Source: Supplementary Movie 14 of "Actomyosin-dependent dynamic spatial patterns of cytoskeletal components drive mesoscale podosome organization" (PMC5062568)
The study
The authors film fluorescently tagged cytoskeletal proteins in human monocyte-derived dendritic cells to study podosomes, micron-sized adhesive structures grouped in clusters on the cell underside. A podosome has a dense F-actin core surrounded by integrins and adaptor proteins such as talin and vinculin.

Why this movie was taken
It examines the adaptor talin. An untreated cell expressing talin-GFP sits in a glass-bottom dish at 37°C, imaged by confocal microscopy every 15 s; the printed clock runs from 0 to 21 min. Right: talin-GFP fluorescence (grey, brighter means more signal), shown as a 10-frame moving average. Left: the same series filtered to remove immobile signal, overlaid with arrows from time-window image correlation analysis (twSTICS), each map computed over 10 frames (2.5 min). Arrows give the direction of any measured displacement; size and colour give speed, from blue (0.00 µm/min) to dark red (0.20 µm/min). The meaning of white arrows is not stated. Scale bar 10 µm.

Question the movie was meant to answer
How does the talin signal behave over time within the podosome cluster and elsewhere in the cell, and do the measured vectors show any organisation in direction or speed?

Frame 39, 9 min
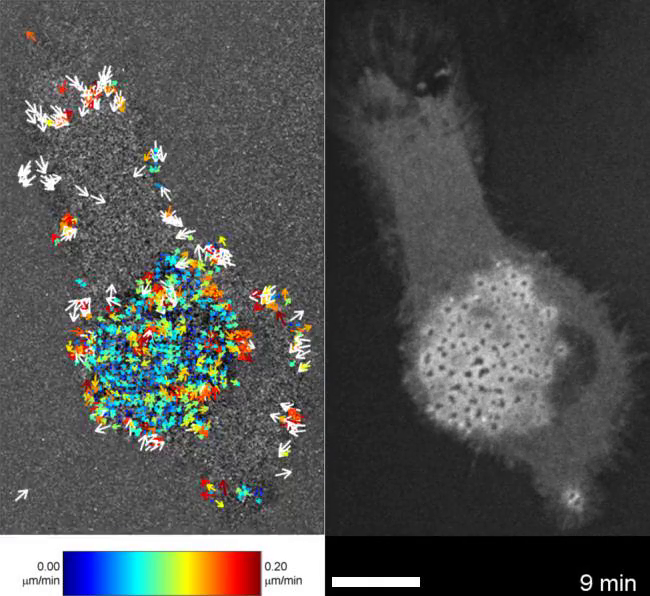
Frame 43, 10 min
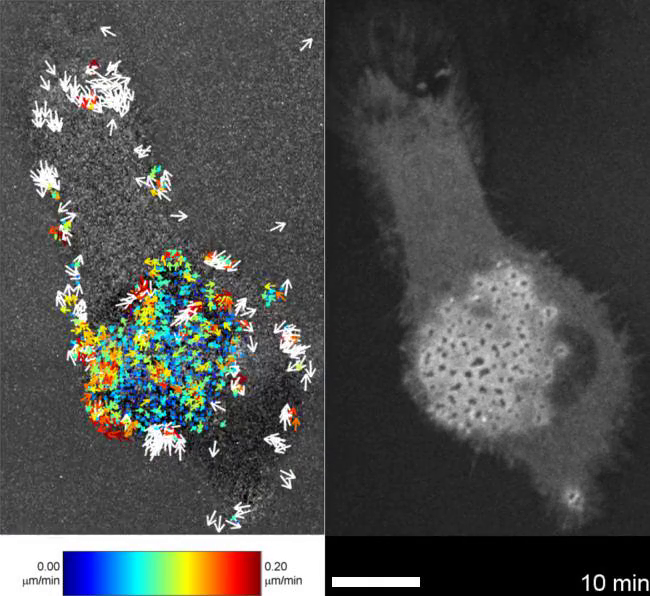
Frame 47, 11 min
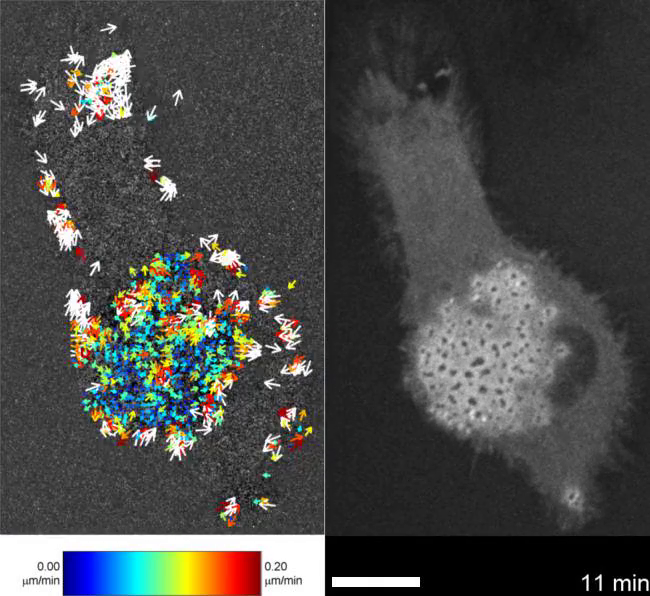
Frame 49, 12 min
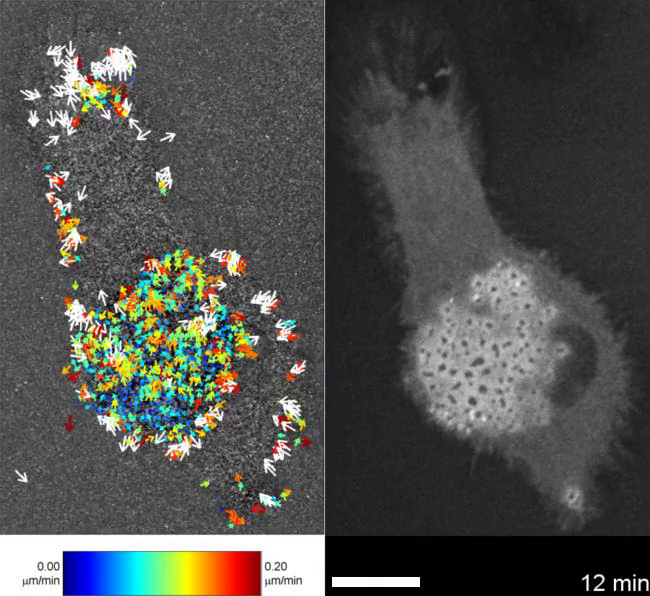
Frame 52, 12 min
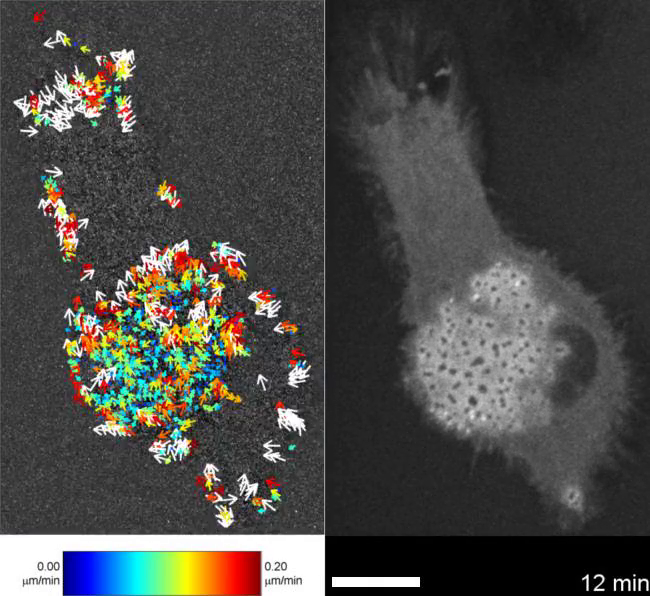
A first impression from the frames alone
Cores fade across the cluster and recover, while the knob and tip keep clear structure. Seen: the dark cores weaken over most of the cluster from about 9-10 min, are faintest near 15 min and regain contrast from about 16 min. Over the same period the knob still shows talin around a dark centre, and the tip shows distinct strands around talin-poor gaps (about 12-16 min). A uniform focus drift should blur these basal structures too, so the fading may be at least partly a collective state of the cluster, such as shorter cores, talin moving over the cores, or the ventral membrane lifting under the cluster. Inference: a reversible, cluster-wide softening lasting several minutes, slower than the exchange of single adaptors. The notes left focus drift and biology level; the knob and tip may be usable as internal focus references. A tilted focal plane or local dome-like lift remains possible.

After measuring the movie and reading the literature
Podosome fading is mostly a focus change
In this one filmed cell the dark podosome centres fade for about seven minutes and then return in an abrupt step that is also seen elsewhere in the cell, with the cell body and protrusion tip dimming while the cluster and knob brighten, which is best explained by slow focus drift followed by refocusing, although no depth images exist to prove it.

The first reader saw talin-poor podosome cores fade and return, and suggested a collective state because the knob and protrusion tip seemed to stay sharp. This is one cell and one fade, without z-stack, raw frames or acquisition log, so the cause is inferred.

The fade is real. Core-scale contrast falls from 0.116 at frame 33 to 0.096 at frame 61 and is 0.118 at frame 71; cluster brightness falls 9% and returns. The podosomes stay: about 110 dark minima are found throughout, but about half as many are deep.

The recovery is abrupt. Each displayed frame averages ten raw frames, so a sudden change appears as a ten-frame ramp. Cluster recovery is such a ramp, and simulated transitions fit best at one or two raw frames, 15-30 s. Coherent change starts at the same frame in six of seven zones outside the cluster, and two frames earlier in the knob. Upper body, right flank and tip dim while cluster and knob brighten. Brightness scaling cannot do that; moving the optical section towards the glass could. Outside the cluster, the fade map is reversed in this step (r=-0.65), and a second step near frame 76 resembles the first (r=0.74). The proposed references fail: the knob falls and partly recovers with the cluster, and the tip steps the other way.

Several measurements do not fit neatly. Inside the cluster the fade map is barely reversed (r=-0.14) and the two steps do not match (0.06). An early window reverses outside the cluster almost as strongly (-0.59). The tip fits a slower change, and the left flank brightens in both fade and first step. The second step may include intensity rescaling. Podosome turnover or local remodelling, such as the grey crescent in the upper cluster, probably adds to the picture. I put focus drift with refocusing at about 80% as main cause; a collective cluster state is unlikely (about 5%).

One caution concerns the vectors. Fast arrows cover 9% of coloured arrow pixels in the cluster before the fade, 28% during it, 70% in the windows that first include the step and 5% afterwards (maps). But the second step brings no burst (1-5%), so a step alone does not explain it. The link is temporal, from one event, and the flow analysis was not rerun. The burst near 15 min is doubtful as talin flow. The published figure uses the first 3 min, before the fade.

None of four other movies shows the pattern, and the parts of the paper examined do not mention it. The nearest published process, podosome height waves, decorrelates with distance, unlike this step.

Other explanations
1. Collective podosome state (shorter cores, talin over cores). For: the ~7 min fade is within the several-minute range of podosome oscillations; the cluster's internal pattern is not simply reversed at the step. Against: recovery within about 15-30 s, with coherent changes outside the cluster. About 5% as main cause.
2. Local ventral-membrane lift or remodelling. For: a grey crescent opens in the upper cluster around f46-66 and largely refills by f72-80. Against as whole explanation: steps in the protrusion and flanks. About 12% as main cause; a local addition to focus drift is plausible.
3. Whole cell rising and dropping. Optically the same as focus drift and not separable here; unlikely in 15-30 s. About 3%.
4. Bleaching, bleach correction or display scaling. Rejected as sole cause of fade and step 1 by opposite signs and by the fall in normalised contrast; may contribute to step 2.

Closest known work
Nearest: PMC5062568 (source, opened): talin flow in this same cell and correlated neighbouring podosomes; no cluster-wide fade.
PMC10202956 (opened by passages): podosome height oscillations of several minutes, wave-like and decorrelating with distance; differs from an abrupt step shared with the rest of the cell.
PMC9189428 (opened by passages): cell-scale buckling under monocytes on soft gels; precedent for out-of-plane deformation, not for this contrast change on glass.
PMC11987581 (opened by passages): STICS with superimposed intensity fluctuations in podosomes; no focus step in the passages read.
PMC5943362 (abstract only): keeping focus in time-lapse imaging is a recognised problem.
Nothing biological is left as new; what is left is a caution about one stretch of this movie.

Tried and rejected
Lateral Gaussian blur of f71 did not reproduce f61 (rms ~15), so blur alone is not claimed. Per-zone contrast of tip and nucleus gave scattered step times. Off-cell background falls on the left but not on the right during step 1 and was not used. Whole-image lateral shift from f61 to f71 is under 1 px. The idea that any refocus step creates fast arrows was tested against step 2: fast arrows stay at 1-5% in f77-87, so that general claim is dropped.

